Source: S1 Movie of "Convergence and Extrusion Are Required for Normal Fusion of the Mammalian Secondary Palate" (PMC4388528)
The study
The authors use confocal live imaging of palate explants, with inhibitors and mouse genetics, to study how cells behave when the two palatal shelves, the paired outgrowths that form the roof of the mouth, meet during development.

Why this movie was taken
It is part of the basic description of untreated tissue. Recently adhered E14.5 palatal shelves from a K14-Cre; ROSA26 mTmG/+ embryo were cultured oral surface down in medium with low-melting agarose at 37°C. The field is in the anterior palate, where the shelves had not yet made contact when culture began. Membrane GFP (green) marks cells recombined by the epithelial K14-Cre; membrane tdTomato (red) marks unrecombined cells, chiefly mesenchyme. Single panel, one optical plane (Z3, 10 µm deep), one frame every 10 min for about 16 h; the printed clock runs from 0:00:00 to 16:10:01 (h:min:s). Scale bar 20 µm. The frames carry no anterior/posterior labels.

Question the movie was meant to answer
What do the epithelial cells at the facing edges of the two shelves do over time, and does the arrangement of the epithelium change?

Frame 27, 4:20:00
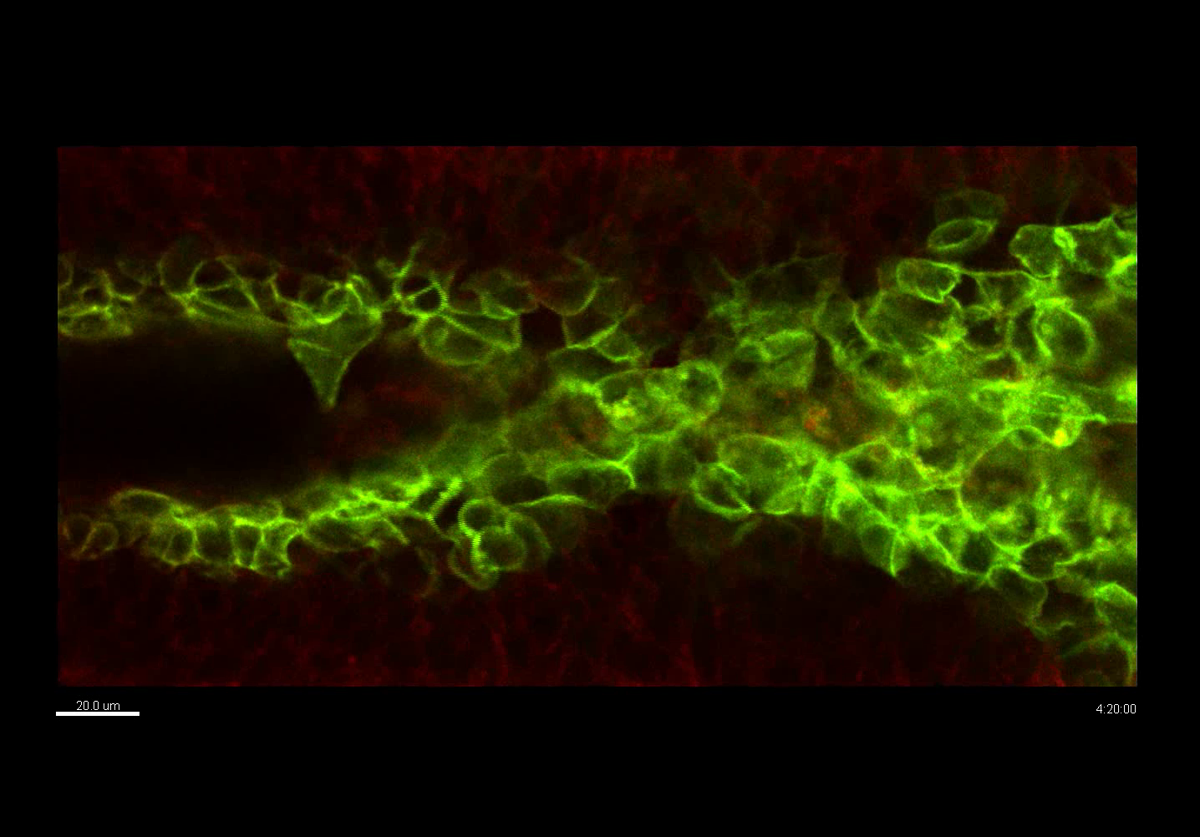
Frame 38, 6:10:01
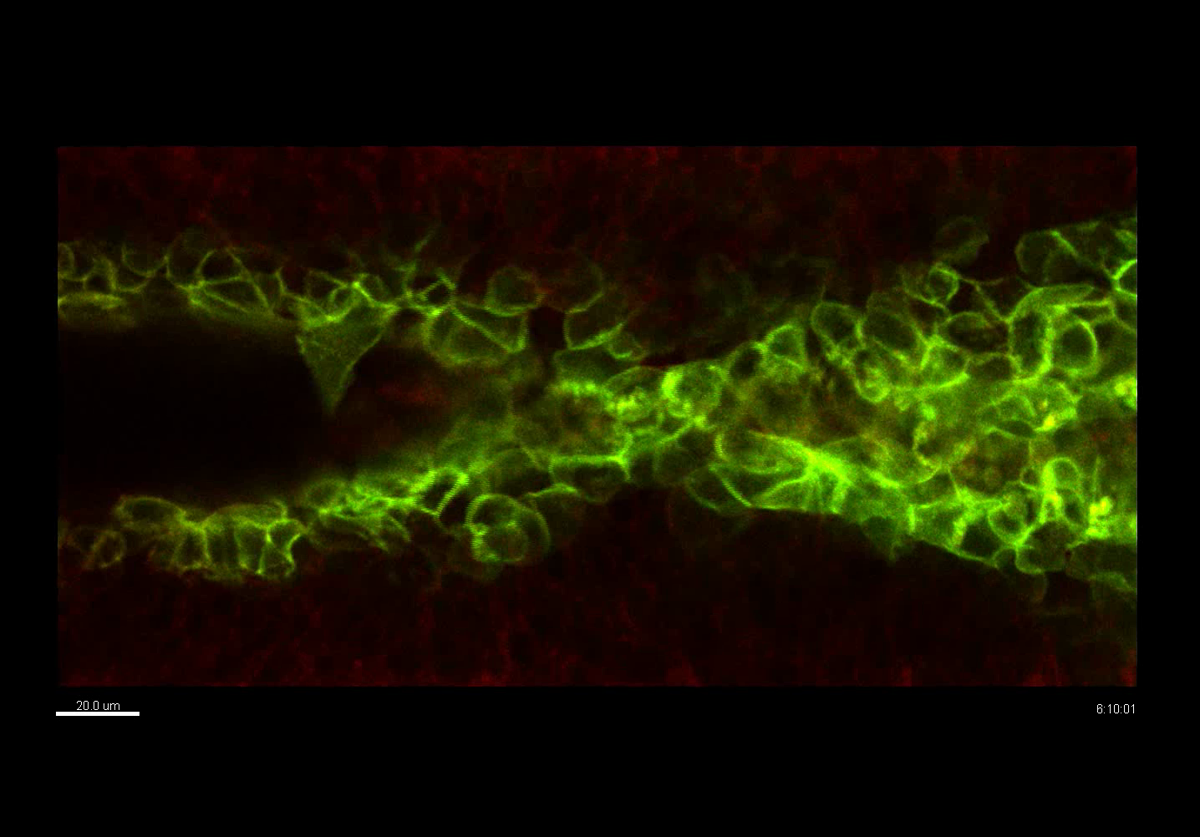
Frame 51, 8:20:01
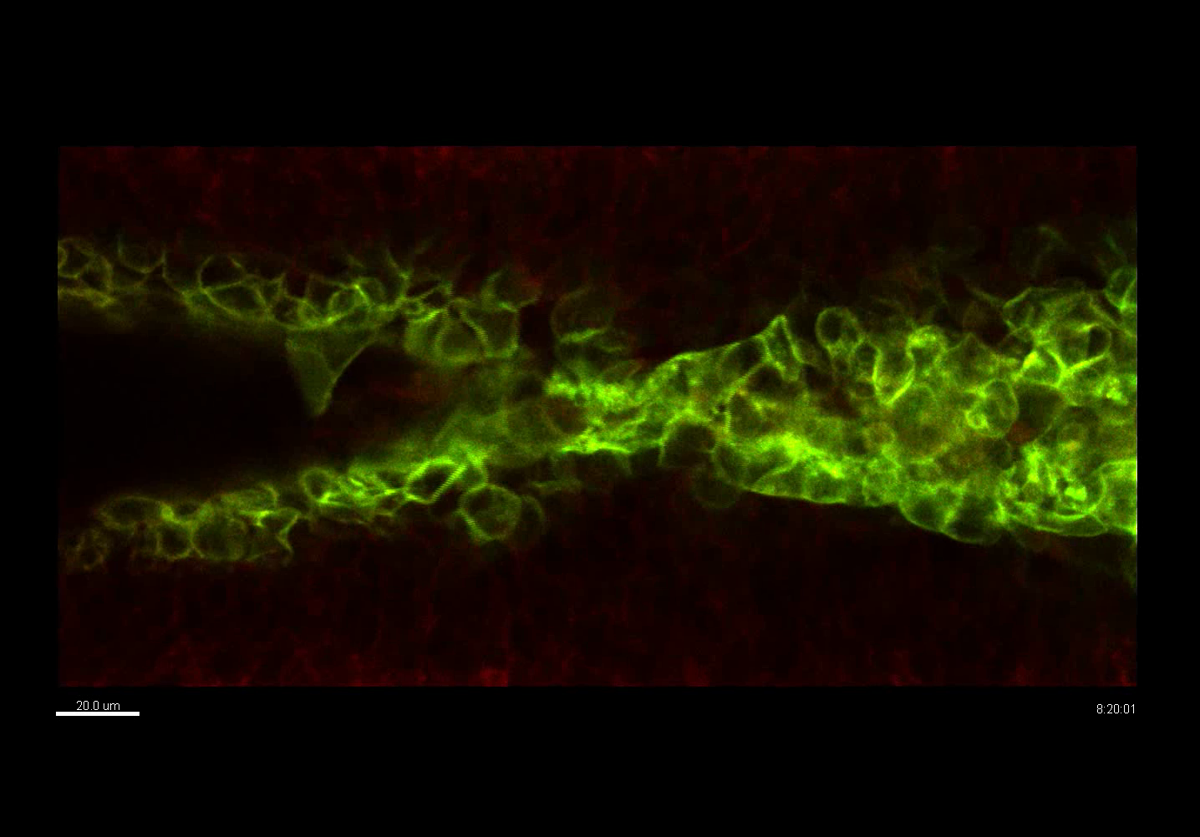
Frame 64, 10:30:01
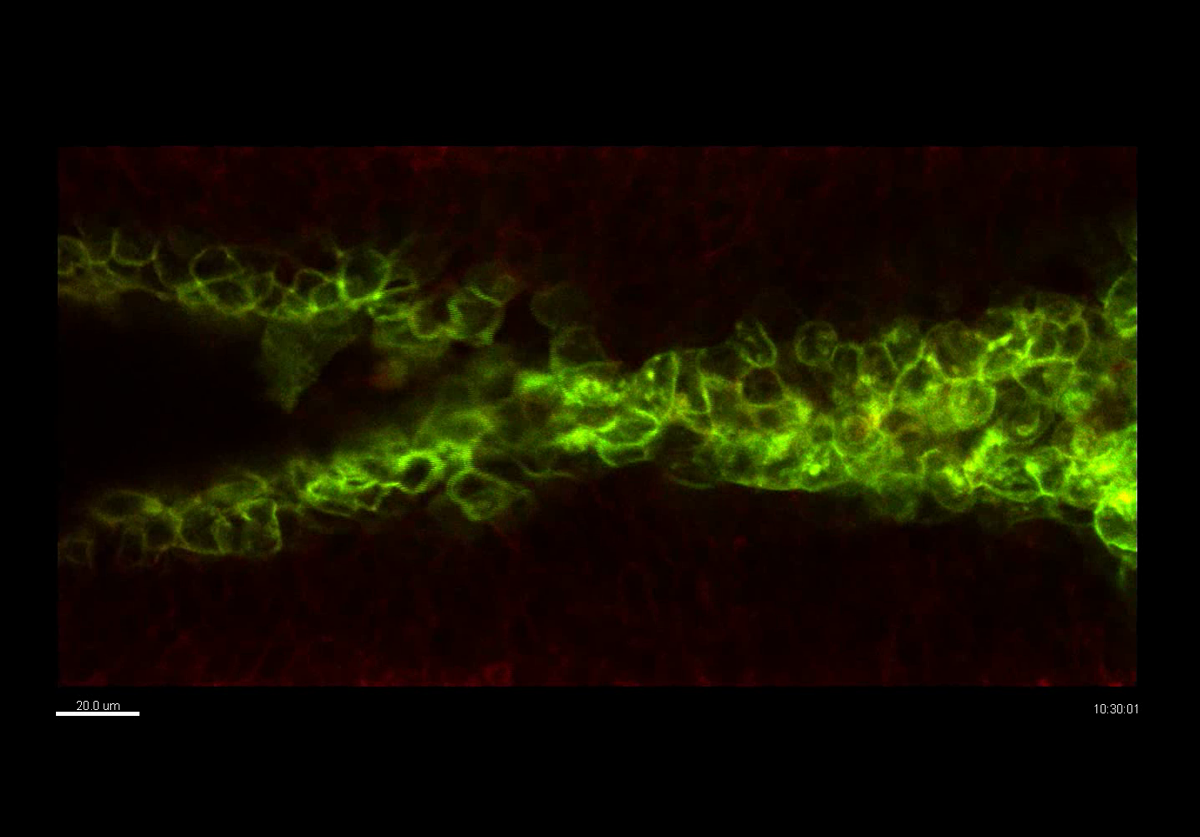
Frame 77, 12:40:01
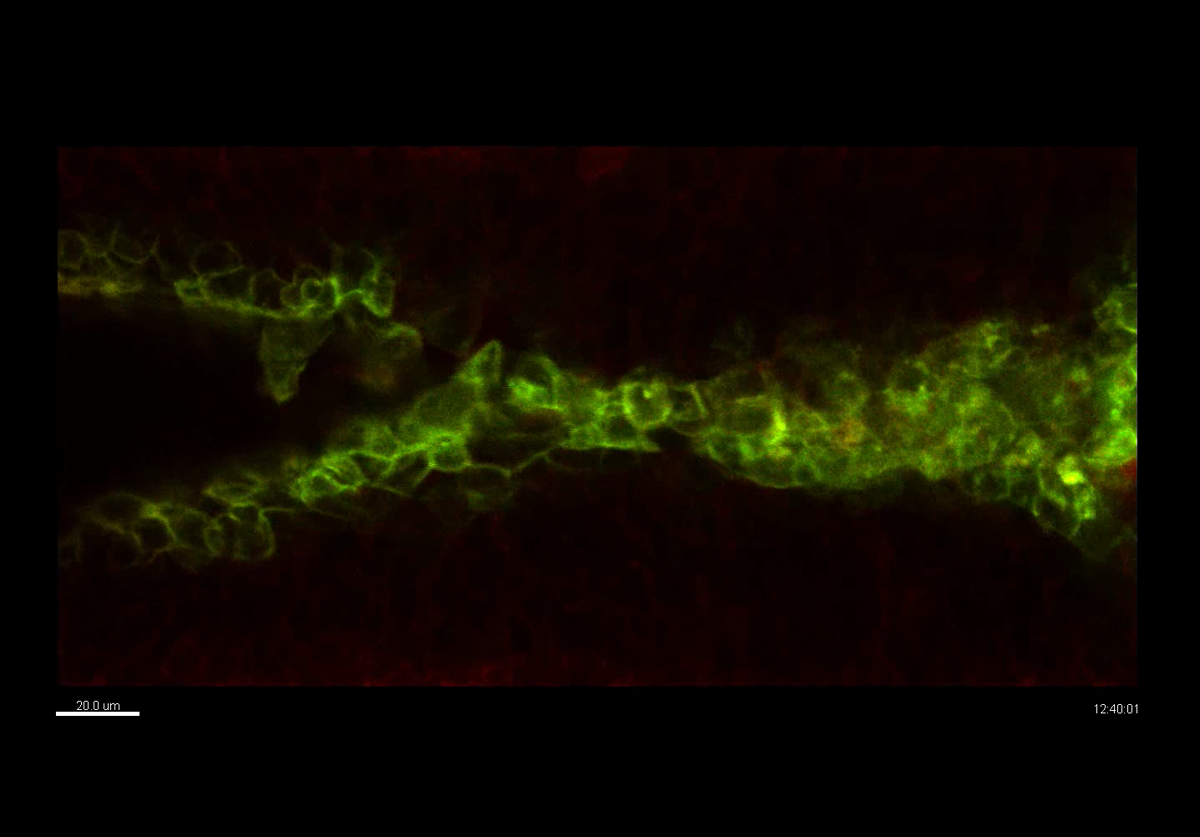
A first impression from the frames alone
While the joined epithelium narrows, landmarks inside it also slide along the seam toward the open cleft. Seen: a bright lobed body deep in the closed end can be followed from about 5:00 to 10:00 and moves roughly 12-15 µm along the seam toward the open cleft. The nearby rounded cell with a ring inclusion moves about 10 µm the same way from 7:20 to 10:30, and the triangular protrusion about 9 µm from 5:00 to 10:00. A rounded cell on the opposite shelf beside the open cleft moves only 1-2 µm (all rough readings from contact sheets). Established: cells that intercalate across one axis often lengthen the tissue along the other. Inference: narrowing may be paired with flow along the seam, carrying epithelium toward the unfused region and helping closure spread. However, deep markers move at least as far as the protrusion, so tissue may be fed or pushed in from beyond the field rather than the visible seam lengthening. The notes give only a local 4-5 µm shift.

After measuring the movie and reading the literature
Palate seam drifts forward, not because it narrows
In one mouse palate explant the joined lining drifts toward the still-open gap, but connective tissue beside the joined end drifts too, most narrowing comes before this drift, the seam does not lengthen in this plane, and the paper already plots the forward bias.

The tests that would settle this finding, all z planes and more explants, could not be run, and three that I could run came out against its interpretation.

The first reader saw landmarks in the joined epithelium sliding toward the open cleft while the opposite shelf stayed put. The slide is there at regional level: the closed-end centre moves about 11-12 um in f31-61 (33 tracks in two bins). None of the three named landmarks has a closed two-way track, so their individual distances remain approximate. The contrast fails, because open lower-shelf epithelium drifts 3.5-5.5 um the same way in 4 of 4 bins.

The reader's own refutation test was co-moving mesenchyme. In 4 of 4 right-hand windows it moves 2.5-5.5 um toward the cleft, and in 6 of 6 left-hand windows it stays within 1.1 um. The match is incomplete: lower-shelf mesenchyme beside the middle seam hardly moves. After subtraction, 23 of 24 regional groups keep some movement toward the cleft, mostly 1-7 um. These groups come from one explant, and 12-25% of mesenchyme blocks are frozen by compression. Shared deformation plus some slip is therefore my best reading, at about 65%; its cause is untested.

Narrowing does not time or shape the flow as proposed. At least 80% of the f31-61 narrowing is over by f49 in 5 of 5 width bins, whereas flow is near zero until f46. In f61-78 both continue, which is the best evidence on the other side. Strain along the seam is never positive in five windows, and adjacent mesenchyme shortens as well, so even the shortening is not special to the seam.

Other movies give no clean repeat. S2 agrees in direction but may be the same explant; S6 differences change sign. In the ROCK-inhibited explant everything drifts the other way, yet epithelium still lies 2.7 um behind mesenchyme, so the slip may not be an active ROCK-dependent movement, or may be partly a measurement effect.

The source paper plots an anterior-medial bias of epithelial tracks in Fig 1K and 1L without describing it in the text I read. Its Fig 1L mesenchyme is largely posterior and its Fig 1T shows axial separation of epithelial pairs; both differ from my measurements, perhaps because they use other planes or cells (inference). The nearest outside paper that I opened, PMC6562562, reports outward along-axis migration of medial edge epithelium in unpaired shelves. What remains is a small, single-explant measurement of drift relative to mesenchyme. Whether it helps closure spread is untested.

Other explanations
A. Narrowing of the visible seam lengthens it and drives the flow. For: seam narrows; Fig 1S junction rearrangement; Fig 1T pair distance rises from about 60 to 80 um (19 pairs); f61-78 has narrowing and flow together. Against: no lengthening in 5 of 5 windows, at least 80% of f31-61 narrowing by f49 in 5 of 5 bins whereas flow is near zero until f46, largest movement farthest from the cleft. About 8%; extension in other planes or of single cell pairs is not excluded.
B. Pure stage drift. Against: right mesenchyme -5 um while left is near zero. About 5% as full explanation.
C. Objects entering the plane successively. For: focus change f56-61, the paper's oral displacement, no closed landmark track. Against: 535 of 640 grid tracks close. About 15% as main cause, especially of closed-end values.
D. The protrusion or closure front pulling tissue along. Against: displacement is greatest farthest from it. About 3%.
Other: about 4%.

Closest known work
PMC4388528 (source, opened): Fig 1K/L plot anterior-medial epithelial tracks; S4 shows posterior flow in the middle palate. Left as new: local mesenchyme comparison, timing against narrowing, and seam strain, in one explant and plane only.
PMC6562562 (opened, nearest outside paper): in unpaired shelves the medial edge epithelium migrates anteriorly at the anterior boundary of exposed mesenchyme and posteriorly at the posterior one, disturbed by ROCK inhibitor. Same: along-axis epithelial migration. Differs: no opposing shelf, later exposure of mesenchyme.
PMC9188751 (opened): streaming migration of seam trails to oral and nasal surfaces, actomyosin dependent. Differs: later stage and oronasal axis.
PMC7566916 and PMC7008250: search result only, not opened.

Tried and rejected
Large-window red phase correlation: windows overlapped epithelium and the frame border; replaced. Lower windows of a check touched the border (dy forced to 0); discarded. S6/S8 scale detection found the frame border, so S6 microns in a check are void; a check uses 107.5 px read by eye. Stage-jump idea: shared steps of 1-3 px near f54-57 cannot give the regional differences. My first draft read strain as tissue being fed from the fused end; withdrawn because adjacent mesenchyme shortens too.

